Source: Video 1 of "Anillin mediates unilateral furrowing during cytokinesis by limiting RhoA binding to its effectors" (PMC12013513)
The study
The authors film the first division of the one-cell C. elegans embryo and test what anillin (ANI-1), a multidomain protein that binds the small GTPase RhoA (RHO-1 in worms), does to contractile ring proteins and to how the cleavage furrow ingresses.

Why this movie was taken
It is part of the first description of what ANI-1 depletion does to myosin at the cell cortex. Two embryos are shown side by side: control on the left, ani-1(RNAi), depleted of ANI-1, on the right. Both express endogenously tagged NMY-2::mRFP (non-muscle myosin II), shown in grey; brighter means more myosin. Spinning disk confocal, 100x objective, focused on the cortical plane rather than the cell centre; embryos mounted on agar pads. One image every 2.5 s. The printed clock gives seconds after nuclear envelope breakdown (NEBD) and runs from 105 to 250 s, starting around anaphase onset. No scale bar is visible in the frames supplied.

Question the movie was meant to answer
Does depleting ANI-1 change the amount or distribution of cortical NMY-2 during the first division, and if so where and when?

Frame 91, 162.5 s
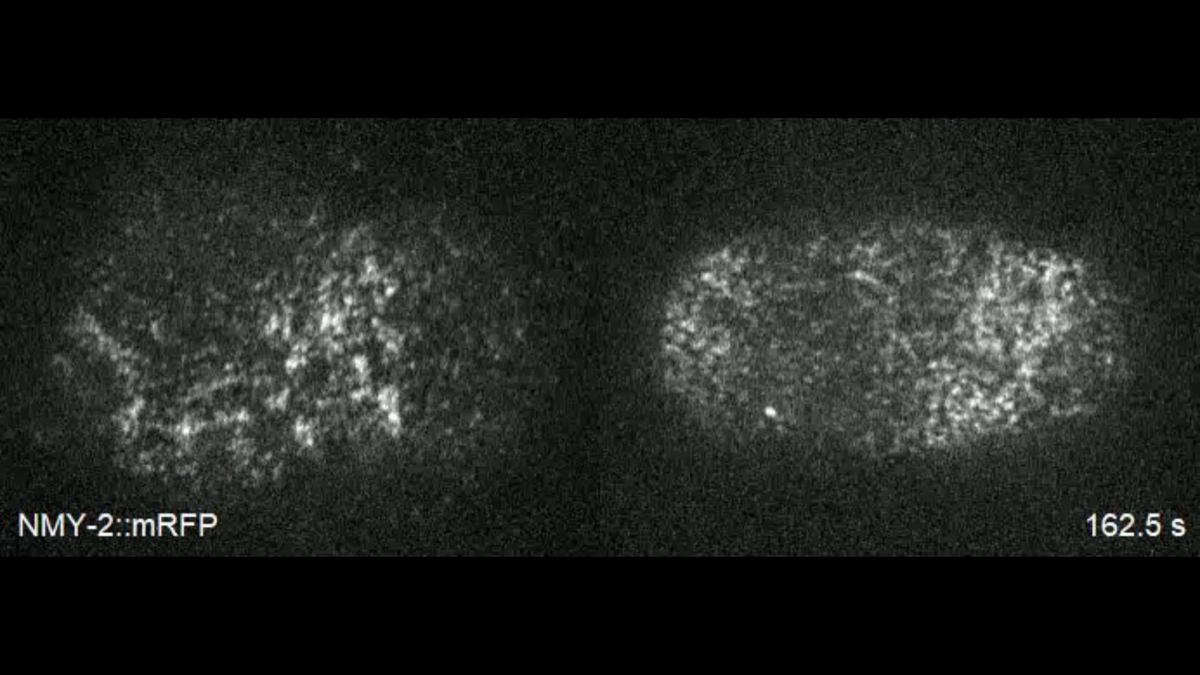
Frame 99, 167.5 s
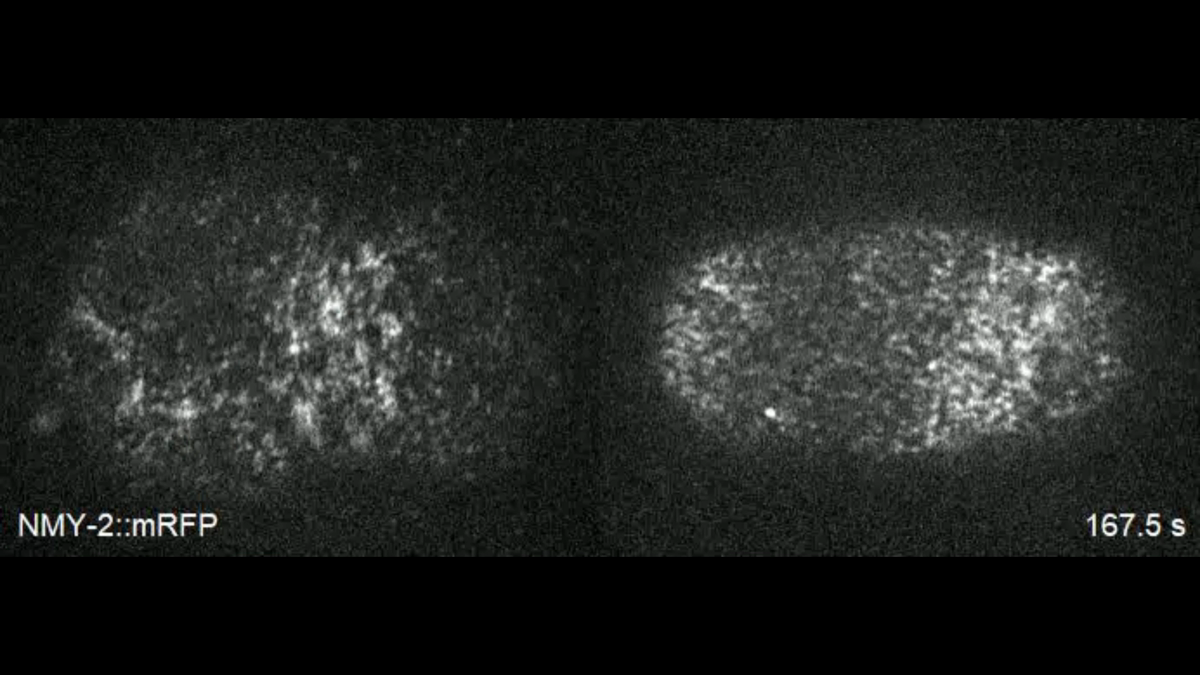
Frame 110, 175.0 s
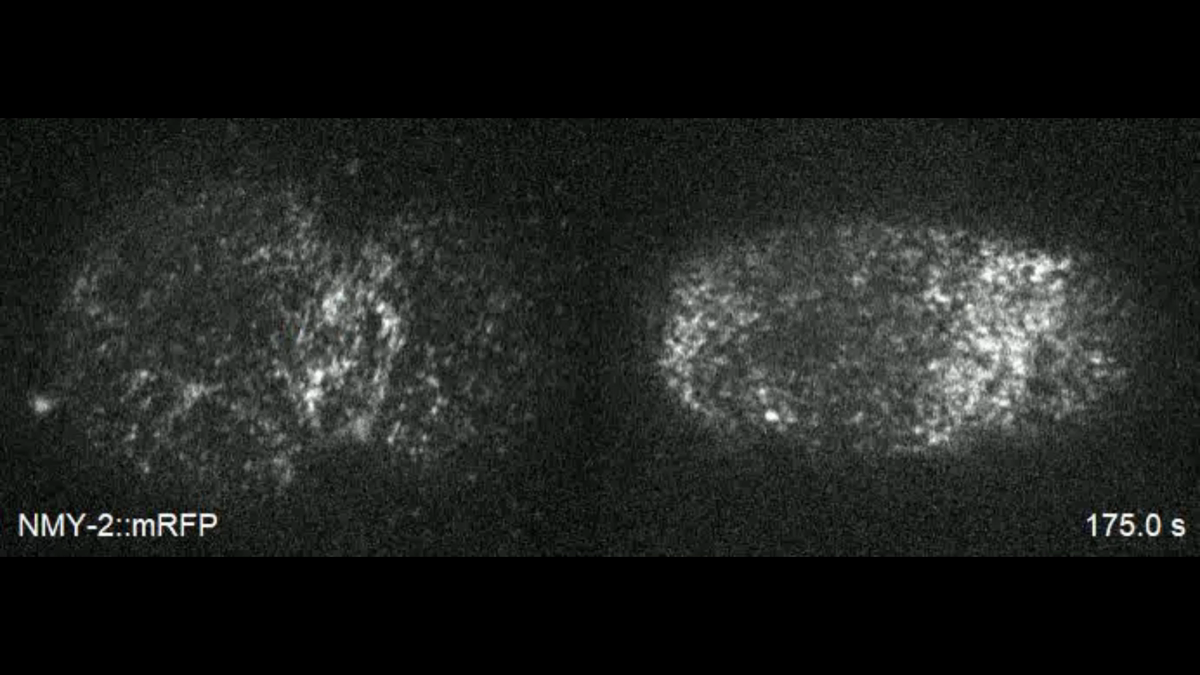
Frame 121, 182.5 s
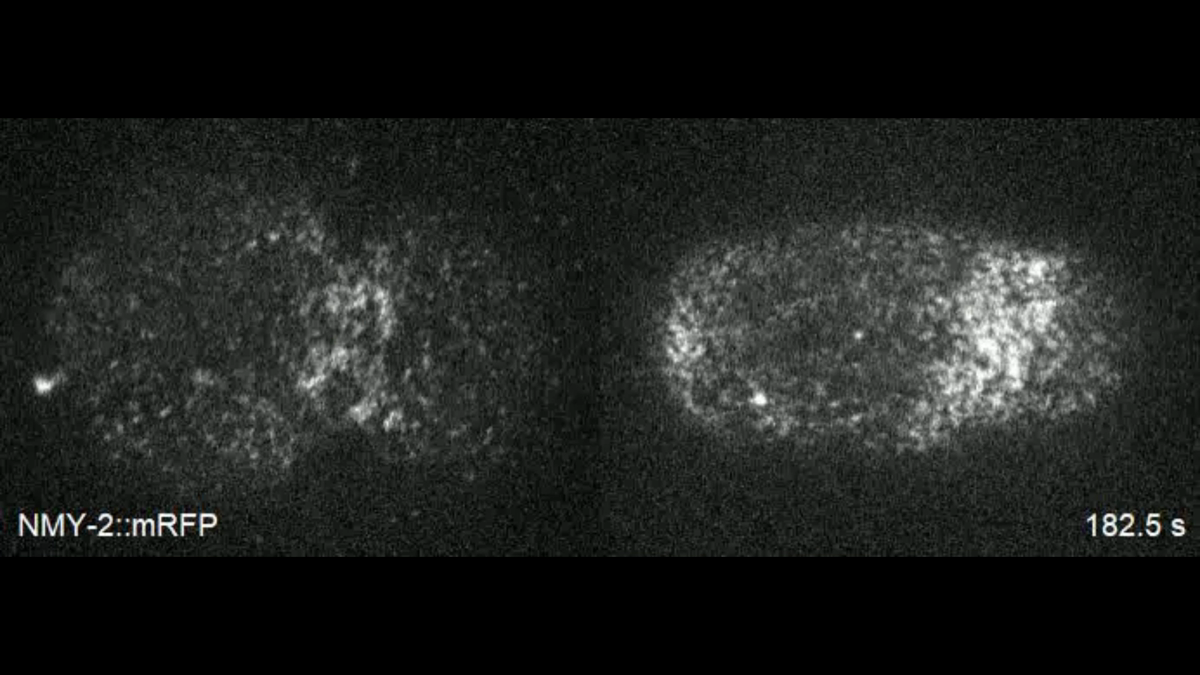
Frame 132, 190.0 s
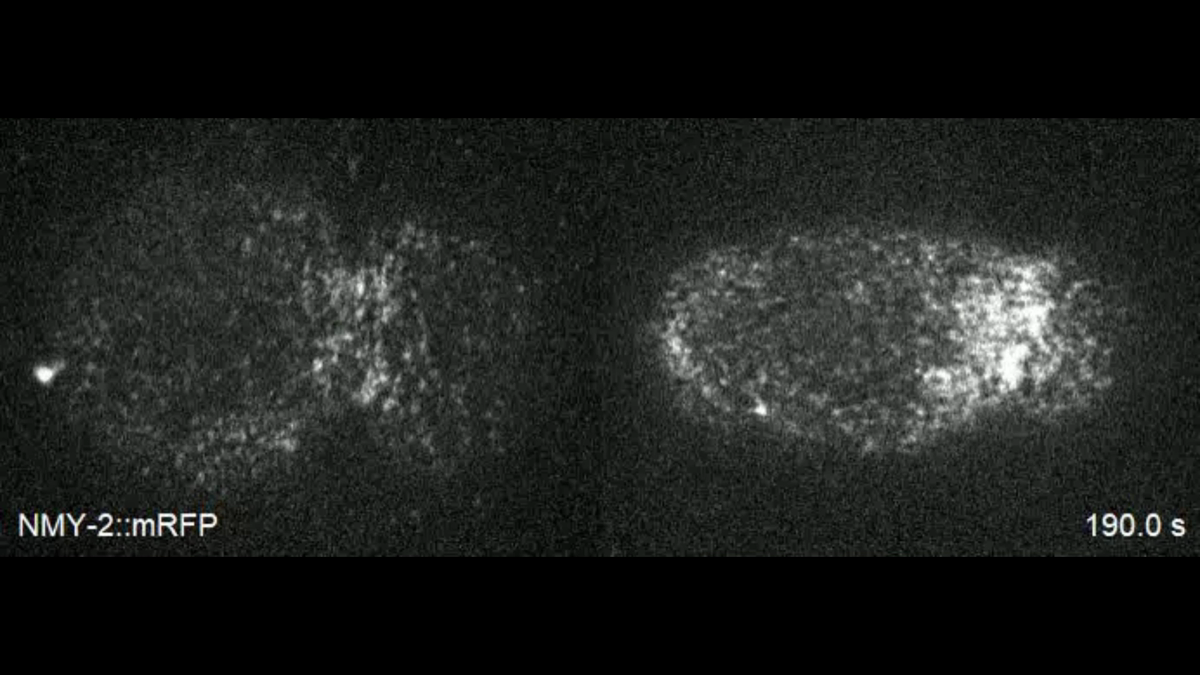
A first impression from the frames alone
Equatorial NMY-2 keeps accumulating after ANI-1 depletion while the control levels off. In the frames, the depleted embryo's posterior-equatorial zone fills and brightens from about 160 s to 190-200 s. The control equator stays level, then dims as its furrow sinks. The notes put equatorial excess over mid-anterior cortex at about 1.2-fold at 162.5 s, rising to about twice the control's highest value by 190 s. A scaffold that only recruits or crosslinks myosin should leave less myosin when removed. Inference: ANI-1 may limit myosin recruitment or retention, for example by sequestering active RHO-1 from Rho kinase or by promoting filament turnover. The difference grows with time, which a fixed display offset would not produce. Delayed sinking of the depleted furrow and unequal focal areas could still contribute.

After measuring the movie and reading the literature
Worm embryos without anillin pile up furrow myosin
In this movie, the one worm embryo lacking the ring protein anillin keeps adding the motor protein myosin where the cell will divide after the one normal embryo has levelled off, a result the paper already reports across many embryos.

What could not be tested comes first: automatic alignment to furrow onset failed, focal depth could not be corrected, and myosin turnover cannot be read from these movies. Cause is therefore taken from the paper's experiments.

During the first division of the worm zygote, myosin gathers in an equatorial band before the furrow folds in. In the one pair shown here, equatorial excess over mid-anterior cortex is alike at 157.5-165 s (44-53 in control, 47-59 without ANI-1). The control then drifts down while the depleted embryo climbs to 114 at 187.5 s, 2.2 times the control's highest value. Three strip widths agree.

The size needs care. The depleted embryo is about 1.75 times brighter before any ring assembles; scaled to that, its peak is 1.1-1.3 times the control's, and it lagged before 155 s. An offset cannot make one curve fall while the other rises, and bleaching works against the rise. The depleted furrow also sinks later, about 190 s against 165-172 s by eye.

The excess repeats in Video 4, where starting brightness matches: peak 125 against 60, above control at 10 of 10 sampled times from 115 to 205 s. Three of 3 embryos keeping a RhoA-binding C-terminus peak at 57-74; 3 of 3 without one peak at 125-149. The timing does not fully repeat, since that control peaks late, at 200 s. Video 5 looks brighter after depletion, but my colour-map measure is mixed. Rho kinase in Video 2 is unresolved: above control at 8 of 16 times.

The source paper reports this as its opening result, citing this movie. Fig. 1D shows near-equal peaks at 165 s and separation at 180 s, n=10 and 16. Population effects are about 5% on a compressed scale, about 1.45-fold for NMY-2::mKate and about 2-fold for uncompressed rings. Hsu et al. had already reported excess myosin enrichment after anillin knockdown.

The first reader's leading idea is the paper's model: ANI-1 occupies the effector face of active RHO-1. In the paper RHO-1 level and recovery are unchanged while effectors rise, and RhoA-binding mutants do not rescue. Slower disassembly remains open; a reviewer raised it and the authors answer indirectly from constriction rate. The observation is sound in this pair, its mechanism is only partly settled, and it is not new.

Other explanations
1. Slower ring disassembly or longer NMY-2 retention (about 20% as main cause). For: a reviewer raised it and signal persists late. Against: the authors cite an unreduced constriction rate, and formin also rises in the ring. The deciding test, NMY-2 FRAP, cannot be run on these movies. 
2. Focus, flattening or later sinking (about 8% as whole cause, likely contributor to size). For: the depleted embryo is brighter throughout and furrows later; not corrected for. Against: the rise from 59 to 114 between 165 and 187.5 s comes mostly before visible sinking; the depleted embryo looks narrower than control in Video 1 but larger in Video 4, yet both show the excess; uncompressed rings have about twofold NMY-2 (Fig. 5B). 
3. Display or brightness offset (about 3%). Explains the higher baseline and part of the twofold figure, not slopes of opposite sign nor Video 4, where baselines match. 
4. Control myosin in rotating patches leaving the strip (about 4%). For: control is patchier, CV 0.42-0.47 against 0.27-0.35 at 135-180 s. Against: whole-zone integrated excess also peaks higher in the depleted embryo, 1,485 against 936 thousand, though the control led until about 157.5 s.

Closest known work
Nearest: PMC12013513 (source, opened): same movie, same result, with population statistics; differs only in using fixed times up to 180 s. Next: PMC10709429 (Hsu et al. 2023, passages opened): anillin knockdown zygotes have a myosin enrichment rate in excess of that expected from closure velocity and flow; same organism and effect, in en face rings rather than the cortical plane. The source also cites Jordan 2016, Kechad 2012 and others for raised actin or myosin after anillin loss; not opened. PMC6063732 (abstract only): ring myosin rises with compression in normal zygotes. Left as new: nothing beyond a continuous time course from one pair of embryos.

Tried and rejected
Automatic furrow-width timing failed twice. Scaling to early anterior signal shrinks the Video 1 peak ratio to 1.1-1.3x. Timing did not fully repeat: in Video 4 the control stays at 21-35 to 185 s but then reaches its own maximum (60) at 200 s, after the depleted peak at 180 s, so "control levels off first" holds in the main movie, not as a rule. Video 5 99th-percentile brightness through the colour map went against the reading at 15-75 s (depleted 112-123, control 129-130) and from 195 s, and for it at 105-150 s (134-160 against 126-128); colour-map luminance may not be monotonic and the first frame holds text, so it is not counted. ROK in Video 2 unresolved (8 of 16). Lag-then-overshoot checked in Video 4 and not supported. Searches for two cited papers did not return them.

